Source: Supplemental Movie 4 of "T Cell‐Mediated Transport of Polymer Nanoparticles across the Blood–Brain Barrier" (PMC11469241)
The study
The authors attach 200 nm PEG-coated polystyrene nanoparticles to the surface of activated mouse CD4+ effector/memory T cells and test how these cells behave at models of the blood–brain barrier.

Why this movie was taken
It is one of the live-imaging examples used to sort T cell behaviour under flow into categories. T cells are perfused over a TNF-α-stimulated monolayer of primary mouse brain microvascular endothelial cells. Grey: transmitted light (the text says differential interference contrast), showing T cells and endothelium. Green: fluorescent (BODIPY) nanoparticles. Single panel. White arrow: flow direction (right to left). A yellow arrow is seen in the last frame; its meaning is not stated, and it probably marks the T cell or particles of interest. Shear stress is 0.2 dyne/cm² for a 5 min accumulation period, then 1.5 dyne/cm². One frame per 10 s, printed clock 00:00 to 25:10 (min:sec). Scale bar 30 µm.

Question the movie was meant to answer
How does a nanoparticle-carrying T cell interact with the endothelial monolayer under flow, and where are its nanoparticles over time?

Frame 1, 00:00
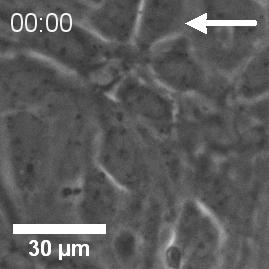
The brain endothelial cells form a confluent sheet that stands in for the vessel wall at the blood–brain barrier, and at this moment it is essentially bare. Broad, flat cells abut one another, and the bright ridges between them are probably thickened or overlapping cell borders, several of which converge on one spot in the upper part of the sheet. No clearly recognisable T cell and no nanoparticle fluorescence is present, so the accumulation phase has probably only just begun.

TNF-α has been used to inflame these cells. In other work, it makes brain endothelium raise ICAM-1 and VCAM-1, which engage LFA-1 and α4β1 integrins on activated CD4+ T cells. The low shear of 0.2 dyne/cm² gives passing T cells time to form those bonds; the later rise to 1.5 dyne/cm² tests whether the bonds hold. An arrested T cell usually polarises, crawls, often against flow, and may then cross between or through endothelial cells.

The experiment adds a cargo question. The particles sit on the T cell surface, so they could be carried along, swept toward the rear uropod, shed, or left behind on the endothelium if the cell squeezes through.

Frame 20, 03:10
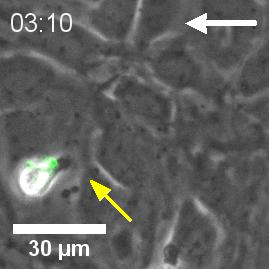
A particle-carrying T cell has now caught on the inflamed endothelium, still within the 5 min low-shear accumulation phase. Other T cells seen earlier did not stay: some swept past quickly enough to smear their nanoparticle signal into a streak, and rounded cells appeared in single frames and were gone 10 s later, so most contacts were brief. Whether those rounded cells carried particles cannot be told, because the two image channels seem to be taken one after the other and a drifting cell moves between them.

The cell that remains was absent at 02:50 and shows only its nanoparticle signal at 03:00, so it arrived within the last 20 s and has already lost its round shape. Its bright, thick body lies downstream, and a small dark process, probably thin and pressed against the endothelium, reaches upstream. This probably reflects integrin-mediated arrest and early polarisation, with the process either a leading edge or an anchored tail; its direction of crawling will tell.

The nanoparticles remain on the cell, clustered along one side and most strongly at the base of that process. The yellow arrow, which first appears now, probably marks this cell's arrest; nothing yet shows crossing.

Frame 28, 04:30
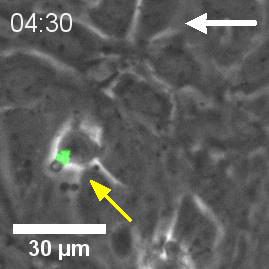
The arrested T cell has polarised and moved its bulk upstream, which settles that the dark process was its front rather than an anchored tail. The front widens first, then between 03:40 and 04:00 the bright, rounded body empties into it. What remains is a flat, dark cell about 15 µm across, with a small ring-like knob trailing downstream, probably the uropod. Actin-driven protrusion in front and myosin contraction behind would produce this sequence.

The nanoparticles, first scattered along one side, have gathered into one compact cluster beside the knob. Rearward membrane and cortical flow has probably swept them there, as it does other surface cargo on polarised T cells.

The front now touches an endothelial ridge, whose nearby outline has changed. Loss of brightness could mean that the cell is spreading on top or has begun slipping beneath the endothelium; the bright edges that persist leave this open. The cell has not yet faced high shear.

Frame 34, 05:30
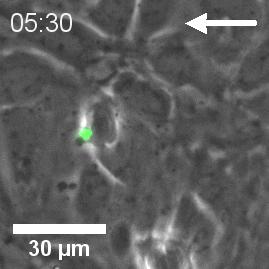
The T cell is crawling over, or possibly beneath, the endothelium, and it holds on as the scheduled change to high shear passes at about 05:00, if the clock began with accumulation. Its bonds are therefore probably firm, whereas another T cell near it at 04:50 was gone 10 s later.

The crawler turns from the ridge it was touching, extends a new front around 05:10 and stretches into a narrow oval reaching the next endothelial border. It covers about 10 µm in a minute, diagonally across and against the flow, so drag is not carrying it. In other work, CD4+ T cells crawl upstream on surfaces that present ICAM-1 (PMC6527389).

The nanoparticles travel with it as a tighter cluster beside the trailing knob, which supports rearward sorting toward the uropod; no shed signal is visible.

The interrupted endothelial ridge becomes continuous behind the cell. This could be a border relaxing after the cell moved off it or closing over a cell slipping underneath. The cell stays dark and flat but keeps bright edges, so crossing remains unproven.

The ruffled front of a second T cell is also spreading into view farther along the sheet, with its rear, and any particles, still out of sight.

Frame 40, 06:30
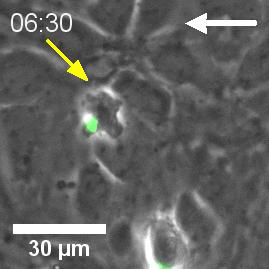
The T cell stops advancing and begins to probe the endothelium at one spot, probably the start of crossing. Until 05:50 it is a smooth oval with an almost continuous bright rim, as expected of a cell still on top. From 06:00 the rim breaks up and the body sends out dark, blunt lobes on several sides; a ring-like bulge on the downstream side at 06:20 is no longer distinct 10 s later. Actin-driven protrusions pushing into or under the endothelium could produce this, and the authors' arrow, reappearing at 06:20, probably marks it. On the same kind of mouse brain endothelium, electron microscopy shows T cells sending many protrusions into and across the monolayer before the nucleus follows (PMC8121105). Lobes spreading on the surface remain possible, because bright rim persists in patches.

The nanoparticles stay compact beside the bright rear knob, shifting only 3–4 µm with it. This rear part probably remains above the endothelium, so the cargo has not been seen to cross.

The second T cell, whose front was already edging in, now brings its body into view farther along the sheet. Nanoparticles appear at its trailing end from 06:10, so its cargo is also held at the rear.

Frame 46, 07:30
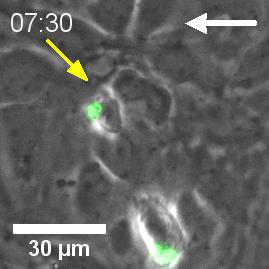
The arrested T cell stops exploring sideways and pulls its visible body in. At 06:40 it still pushes one blunt lobe toward the marked side. By 07:00 the lobes are gone and its dark part has narrowed to a sliver, and by 07:30 it is a small oval against the endothelial border, whose thin line now runs along the cell's upstream side. Either the lobes simply retracted, or part of the cell is passing under the endothelium and losing its outline; the fading upstream rim fits both, so crossing is still unproven.

The nanoparticles stay on the downstream side, but the cluster shifts about 4 µm to the opposite side of the bright region and briefly loosens at 06:50 and 07:20. The cell's rear is therefore being remodelled rather than keeping one fixed knob. No shedding is visible.

The second T cell crawls roughly 6 µm across the flow behind a ruffled front, its particles at the rear. Its thick, bright edges suggest it is still on top of the endothelium.

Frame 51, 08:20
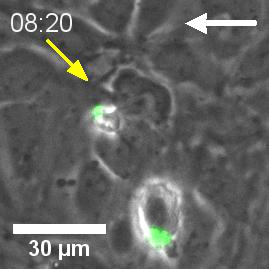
The first T cell is probably now pushing under the endothelium, the strongest sign of crossing so far but not yet proof. At 07:40–07:50 its dark part rounds up inside a nearly complete bright rim, so the earlier fading was reversible. From 08:00 that rim opens on the upstream side, and by 08:20 the dark part has gone, leaving a knobby bright remnant about 10 µm across. Meanwhile faint dark patches and arcs without a bright rim appear just upstream, within the neighbouring endothelial cell's outline, and the border line beside the T cell is interrupted. A front spreading beneath the endothelium would explain all this; retraction into a rounded surface cell, with endothelial shifting, remains possible.

The nanoparticles stay compact on the downstream remnant, probably still luminal, so the cargo lags the front.

The second T cell crawls another 5–6 µm across the flow behind a broadened, ruffled front. Its particles follow as one rear-held mass and draw clear of an endothelial border that the cell had covered, consistent with rear retraction on the surface.

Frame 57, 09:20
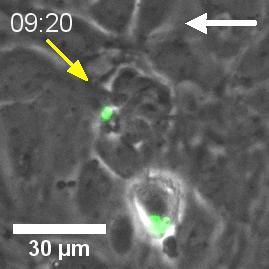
The first T cell is now most likely drawing its body through the endothelium, and the alternative of a cell rounding up on the surface has become much weaker. Its bright remnant, about 10 µm across at 08:20, shrinks steadily from 08:30 and by 09:20 is only a small bright fragment beside the nanoparticles. From 09:00 a dark-outlined knob bulges next to it, round and about 5 µm across at 09:10, probably the cell's rear swelling as bulk leaves it. Over the same minute, rimless dark lobes and curved outlines spread upstream within the endothelial outline. Body volume is probably passing through a narrow opening, with actin protrusion ahead and myosin contraction behind; whether it goes through a junction or a cell cannot be told.

The nanoparticles stay at this last visible rear, moving only about 3 µm upstream. They briefly look like two clumps at 09:10, then one again. They are probably still luminal, perhaps held back at the opening.

The second T cell draws its rear and particles forward about 4 µm, and its ruffled front reaches the end of an endothelial border. Its bright rim and rear-held particles indicate that it is still crawling on top.

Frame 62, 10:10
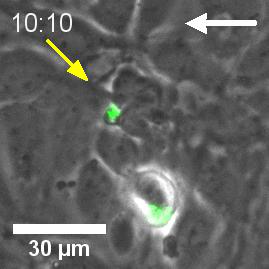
The first T cell's last visible rear swells and collapses beside the nanoparticles instead of simply going in. The dark-outlined knob flattens into a dark wedge by 09:50–10:00, while the bright fragment next to it persists. At 10:10 that fragment is gone and the knob is round again, about 5 µm across, with the cluster lying on it. Pressure from contraction behind a narrow opening could inflate and empty the rear in turn, so part of the cell probably remains outside. Rimless dark patches remain upstream within the endothelial outline, as expected if most of the body already lies beneath, while the endothelial border next to the knob shows again as a thin continuous line.

The nanoparticles shift only about 2 µm upstream and stay compact, so they remain attached or trapped at the rear. Whether they are still luminal or starting to enter cannot be told from this view.

The second T cell pulls its rear and particles forward by about 3 µm. Its broad front loses bright rim on the downstream side from 09:50, where a small ragged lobe meets the end of the endothelial border. It is probably probing that border; the thick bright rim elsewhere keeps it on top.

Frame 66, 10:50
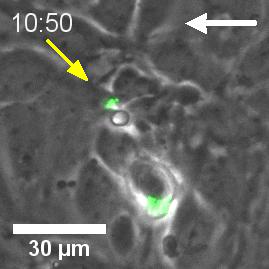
The first T cell's rear bulges again, more strongly than before, while the front probably spreads beneath the endothelium. The knob widens to about 6 µm at 10:20, gains a dark second lobe at 10:30, becomes one dark lobe at 10:40, and by 10:50 is a smooth, bright-centred sphere about 6 µm across. Such rapid reshaping within 10 s resembles blebbing, perhaps from contractile pressure behind a narrow opening. Upstream, a rimless dark lobe bulges against an endothelial border about 25 µm from the particles by 10:40, consistent with a long subendothelial protrusion.

The nanoparticles split into two clumps at 10:20, then regroup beside the knob rather than on it, about 3 µm from their earlier position, mainly across the flow. They may sit on a thin tether or be detaching; being left behind is now possible.

The second T cell brings its particle-laden rear forward about 3 µm. Its front darkens and its thick rim thins and breaks up, so it is flattening, or perhaps starting to slip under.

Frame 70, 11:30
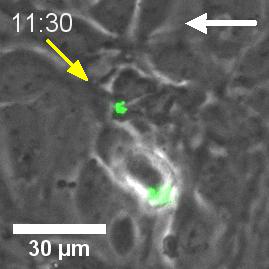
The first T cell now draws in its last visible rear, which fits completion of crossing better than a rear left outside. The 6 µm sphere darkens at 11:00 as a second bleb appears beside it; by 11:10 this new bleb has grown to about 5 µm and the old sphere has collapsed to a dark remnant, as if fluid had passed from one to the other. The new bleb then shrinks in turn, and by 11:30 only a dark patch remains. Contraction is probably emptying the rear through the opening, although collapse on the surface could look similar. Ahead, the rimless lobe that bulged against an endothelial border is lost between 11:10 and 11:20, and that border becomes interrupted, as if the hidden front had pushed past.

The nanoparticles loosen into separate dots at 11:00–11:10, then regroup about 3 µm away, mainly upstream and nearer the vanishing knob. This weakens my suggestion that they were detaching: they are probably still tethered and pulled after the rear, but entry is unproven.

The second T cell brings its particles forward about 3–4 µm. Its bright rim thickens again along the sides, so it is probably still on top.

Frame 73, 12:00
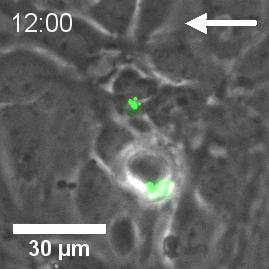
The first T cell's nanoparticles now travel upstream with its hidden body, which makes it more likely that its rear has followed through the endothelium and that the cargo was not left behind. The cluster moves steadily, about 4–5 µm in 30 s against the flow, so drag cannot be carrying it. It advances along a thin bright line that shortens as it comes, while the line's upstream end stays nearly in place. The line could be a taut membrane tether or an endothelial fold closing over the tail. No rear bulge returns, and separate dots within the cluster stay together. The authors' arrow disappears after 11:30, perhaps because they scored crossing as complete, but particle depth cannot be read here.

The second T cell shortens its dark centre from an oval to a rounder shape and draws its particles forward about 2 µm. Its bright rim fades on the front and upstream side but persists at the rear. This weakens my view that it was wholly on top: its front may be flattening or starting to slip under.

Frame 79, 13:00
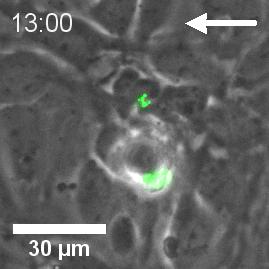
The first T cell's nanoparticles keep following its probably hidden body, but the pull has slowed: the cluster moves about 3 µm upstream in a minute, against 4–5 µm in the previous 30 s. It opens from a compact clump into a loose group of dots, and none leaves. The particles are probably spreading over membrane that is relaxing or being reshaped. The thin bright line beside them becomes covered or lost by 13:00, and no bright rear bulge returns. This fits a rear already drawn in, but does not show the cargo's depth.

The second T cell spreads its front while contracting behind. A dark crease along its upstream side at 12:10–12:20 disappears, then bright ruffles gather at the front from 12:30 and the sheet widens downstream. Its dark centre shrinks and blurs, while the particle-laden rear advances about 3 µm. The returning ruffles weaken my suggestion that the front was slipping under; active protrusion on the surface is more likely.

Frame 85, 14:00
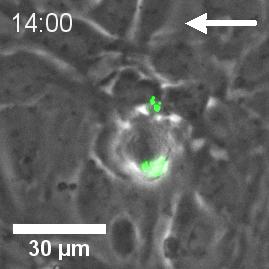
The second T cell now drives a fresh front across the flow until it lies beside the first cell's nanoparticles. Its scattered ruffles draw into a pointed front by 13:20, while the dark centre widens behind it, as expected if actin protrusion spreads the cell thinner. From 13:30 a row of bright beads and wedges lies between this front and the nanoparticles. The outermost bead stays fixed from 13:30 to 14:00 while the cell advances, so it is probably endothelium raised along the edge of the hidden first cell; the beads nearer the cell could be its own ruffles. Its rear follows by 3–4 µm, pulling away from an endothelial border, and its particles stay there in one mass. The bright rear and sides favour crawling on top.

The first T cell's particles drift steadily 3–4 µm, mainly upstream. The cluster tightens at 13:40, then opens into a few dots that stay together. The two rimless dark lobes beside it merge into one broad patch, probably the hidden body reshaping. Carriage by that body remains the likeliest reading, but because the second cell's front now comes so close, later movement may partly reflect that cell pushing or pulling the cluster. Particle depth remains unresolved.

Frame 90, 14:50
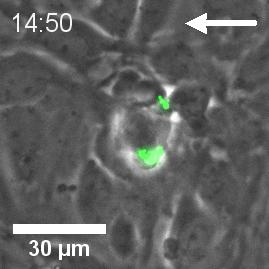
The first T cell's nanoparticles are probably still being carried by its hidden body. The cluster moves about 3 µm almost directly upstream and tightens from separate dots into one short clump. The second cell advances mainly across the flow, so simple pushing is a poorer explanation, although contact could still tug on the cluster. Upstream of the particles, a rimless dark lobe becomes rounder and sharper from 14:10, while the broad downstream patch is split by a lighter band at 14:40–14:50. The subendothelial body is probably shifting its volume upstream, and the bright wedge between the two lobes may be endothelium folded over it. Particle depth remains unresolved.

The second T cell contracts its rear toward a nearly stalled front: its particles advance about 4 µm in one mass. The bright wedge along its front thins by 14:30 and is largely lost by 14:40, so the front may be flattening or folding back. The bead at the upstream corner stays bright and does not move as the cell shortens, which suits a raised patch of endothelium better than the cell's leading edge. The bright sides and rear are still on top.

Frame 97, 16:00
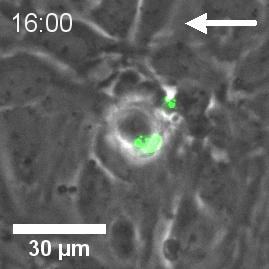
The second T cell contracts and rounds up on the endothelium. Its rear and particles advance about 4 µm across the flow while the front barely extends, so its dark centre becomes smaller and rounder. From 15:20 the bright rim thickens around the front as well, forming a broad ring by 15:40, which makes a front slipping beneath the endothelium unlikely. Myosin contraction outpacing protrusion could explain it. The particles stay in one rear-held mass.

The bright bead between the two T cells keeps its place and at 16:00 briefly shows a tiny ring about 3 µm across. This is probably a bulge or curl of membrane at the endothelial edge over the hidden cell, although a bleb from either T cell cannot be excluded.

The first T cell's nanoparticles move only about 2 µm upstream and settle compactly beneath the bright wedge. They may be held where endothelium folds over the cell, or the hidden body may have slowed. The rimless upstream lobe loses its sharp outline by 16:00 and darkness extends across the flow, probably the body reshaping. Particle depth remains unresolved.

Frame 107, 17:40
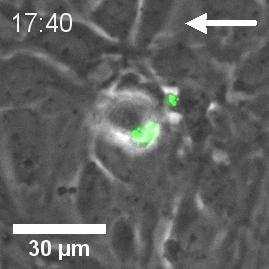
The second T cell resumes crawling after its rounded pause, still on top of the endothelium. Its rear and particles advance about 3–4 µm across the flow in 100 s, slower than before. The front rim becomes diffuse and broken around 16:20–16:50, then re-forms as a broad bright arc that covers part of the dark area ahead. The dark centre changes from round to an oval lengthened along the flow, so the cell is probably spreading sideways while its rear keeps contracting. Its particles remain one rear-held mass.

The tiny ring between the two cells closes into a compact bright bead by 16:50. The bead stays put while the second cell's body pulls away from it, so it probably belongs to the endothelium beside the hidden first cell; membrane left adhering by the second cell is less likely.

The first T cell's nanoparticles have nearly stopped, moving only about 1 µm. That they hold while the neighbour moves argues against that cell dragging them. The hidden body has probably paused, or the cargo is anchored at the endothelial fold; its depth remains unresolved.

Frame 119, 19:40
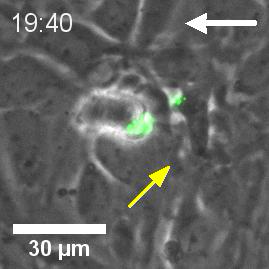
The first T cell's hidden body reorganises after its pause, probably stretching beneath the endothelium with its cargo at the rear. From 19:00 its irregular dark patches draw together into one tapered shape, about 6 µm wide and 20 µm long by 19:40. This body points across the flow, away from the nanoparticles, and bright strips line its upstream side, perhaps endothelium lifted or folded over it. The particles shift only 1–2 µm upstream and stay near its other end, so membrane tethering or trapping at the fold remains possible, and their depth is still unresolved. The authors' arrow reappears, aimed roughly at the tapered end, so it probably highlights this cell's behaviour rather than just the crossing step.

The second T cell turns its front downstream. Its rim breaks into beaded ruffles by 19:00, then the front spreads about 6 µm and the body elongates along the flow. The particles move about 3–4 µm with the upstream rear. The rim re-forms almost all round, so this cell is still on top.

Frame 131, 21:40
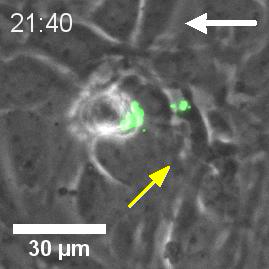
The first T cell's hidden body extends farther, probably crawling beneath the endothelium with most of its nanoparticles in tow. Its tapered end sends out a dark, rimless lobe from 20:00, which widens by 21:20 and turns upstream, reaching about 10 µm beyond the old tip. The broken bright strips along its upstream side join into a smooth curved line by 21:40, as if endothelium were draped over a lengthening cell. The main cluster moves only 2–3 µm, mainly across the flow toward this body, with one small dot on its leading side. A smaller dot on its downstream side stays at the endothelial border, and a clear gap has opened between them from 20:30, so a little cargo may be getting left at the fold. Following the front's direction favours tethering to the rear over fixed anchoring for the rest, but depth remains unresolved.

The second T cell contracts on top: its rear advances about 3–4 µm, diagonally downstream, toward a nearly stalled front, so its dark centre rounds up. Its cargo stretches into a crescent, and at 21:20 one dot appears separately behind it, then stays put as the cell moves on. This is the first sign of particle loss from this cell, though a thin retraction fibre could still hold it.

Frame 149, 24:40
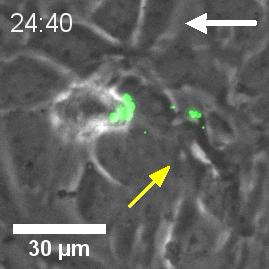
The first T cell, probably beneath the endothelium, draws in its rear and carries most of its nanoparticles along. The dark end that reached past the cluster shortens, is a small oval by 23:40 and is gone by 24:40, while the remaining dark body lies farther across the flow and slightly upstream. The cluster follows steadily, about 4–5 µm in 3 min, which makes fixed anchoring at the fold unlikely. The dot beside the endothelial border does not follow; it holds less than a tenth of the visible signal, so only a little cargo is being left behind. A bright patch grows along the body's downstream side from 22:40, either lifted endothelium or thickened cell edge. Particle depth remains unresolved.

The second T cell re-extends downstream by about 6 µm behind a ragged, bright front, still on top. Its rear-held mass follows by 3–4 µm, but the separate dot stays put, now about 5 µm behind with no visible fibre, supporting its loss.

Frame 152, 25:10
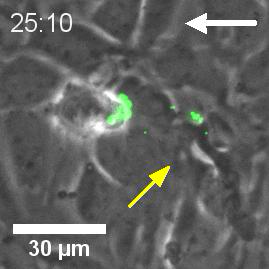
The first T cell, probably beneath the endothelium, is still crawling away across the flow and slightly upstream, with most of its nanoparticles in tow. The main cluster follows by about 1 µm and loosens into a few dots. A separate dot beside the dark body moves almost 2 µm the same way, so some cargo lies ahead of the cluster, probably on the cell itself. The dot beside the endothelial border stays put, strengthening the case that a little cargo has been left behind. The movie therefore favours crossing with most particles retained, but transmitted light cannot prove the cell's or the particles' depth.

The second T cell remains on top, drawing its rear-held particle crescent about 1 µm downstream. Its front rim turns diffuse, then re-forms as an angular, broken edge without clear advance, so protrusion there is probably being remodelled. Its shed dot does not move. In this cell crossing never becomes evident, and nearly all the cargo stays at the rear.

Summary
Activated T cells probably hold TNF-α-inflamed brain endothelium through integrin bonds, then crawl by actin protrusion and rear contraction. Most passing cells do not stay, and none is seen drifting past after 04:50, which fits a change of flow at about 05:00. One particle-carrying cell arrests by 03:10, polarises by 04:30 and keeps crawling against and across the flow through the scheduled shear rise. Its nanoparticles gather at the rear, probably by rearward membrane flow. It probes one spot from about 06:00. From 08:00 to 11:30 its bright-rimmed body shrinks away while rimless dark lobes spread upstream, most likely diapedesis. Its last visible rear swells and collapses several times before it disappears. The cargo then follows the probably hidden body upstream, slows to about 1 µm per minute or less from 15:00 to 19:40, and moves on as the body elongates, leaving one dot by an endothelial border from about 20:30.

A second cell's front is in view from about 04:10 and its particles from 06:10. It keeps a bright rim over most of its outline and stays on top. It crawls across the flow, rounds up near 16:00 and later turns downstream. Its particles stay at its rear, apart from one dot seen separately from 21:20.

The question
The movie answers it partly. The first particle-bearing T cell arrests, polarises, crawls and very probably crosses, and most of its particles go with it. At 07:30 the particles sit on the downstream side of a bright-rimmed cell. By 11:30 that rim is gone and the cluster is compact. By 16:00 and 25:10 it lies well upstream, beside a rimless dark body, so flow cannot have carried it. In other work, T cells that have crossed turn from bright to lastingly dark, whereas merely flattened cells brighten again (PMC9254146); this body does not regain a bright rim in the remaining 13 min. A T cell without visible fluorescence in the paper's Supplemental Movie 5 goes through a similar sequence, from probing cell to shrinking bright remnant to rimless dark body, so the particles are not needed to explain it. At the end more than nine tenths of the displayed signal is still with the first cell; this is a rough figure, because the display is partly saturated. The second cell shows crawling without evident crossing, with rear-held cargo at 07:30, 16:00 and 25:10. Transmitted light gives no depth, so the movie cannot prove that the body or the particles are beneath the endothelium; the cargo could be trailing on a tether.

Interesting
1. The first cell's lost dot lies beside the border where its cluster paused around 16:00. A tight endothelial fold may scrape off or trap loosely held particles. Moderately sure of the place, unsure of the cause. Test: confocal z-stacks with labelled junctions and T cell membrane, comparing attachment strengths.

2. The first cell's rear bulges and collapses repeatedly from about 09:00 to 11:20, once with one bleb growing as its neighbour empties. This could be pressure-driven blebbing as myosin squeezes the cell through a narrow opening. Low to moderate confidence, since folding or surface rounding could look similar. Test: image F-actin and myosin reporters, and inhibit ROCK or myosin II.

3. The second cell, with two to three times the particle signal, turns downstream and by 19:40 lies over the place where the first cell disappeared, yet stays on top. Heavy rear cargo might hinder crossing, the opening may have closed, or this cell may simply not be ready to cross. Very unsure, with one cell of each kind. Test: score crossing against particle load in many cells, including unloaded controls.

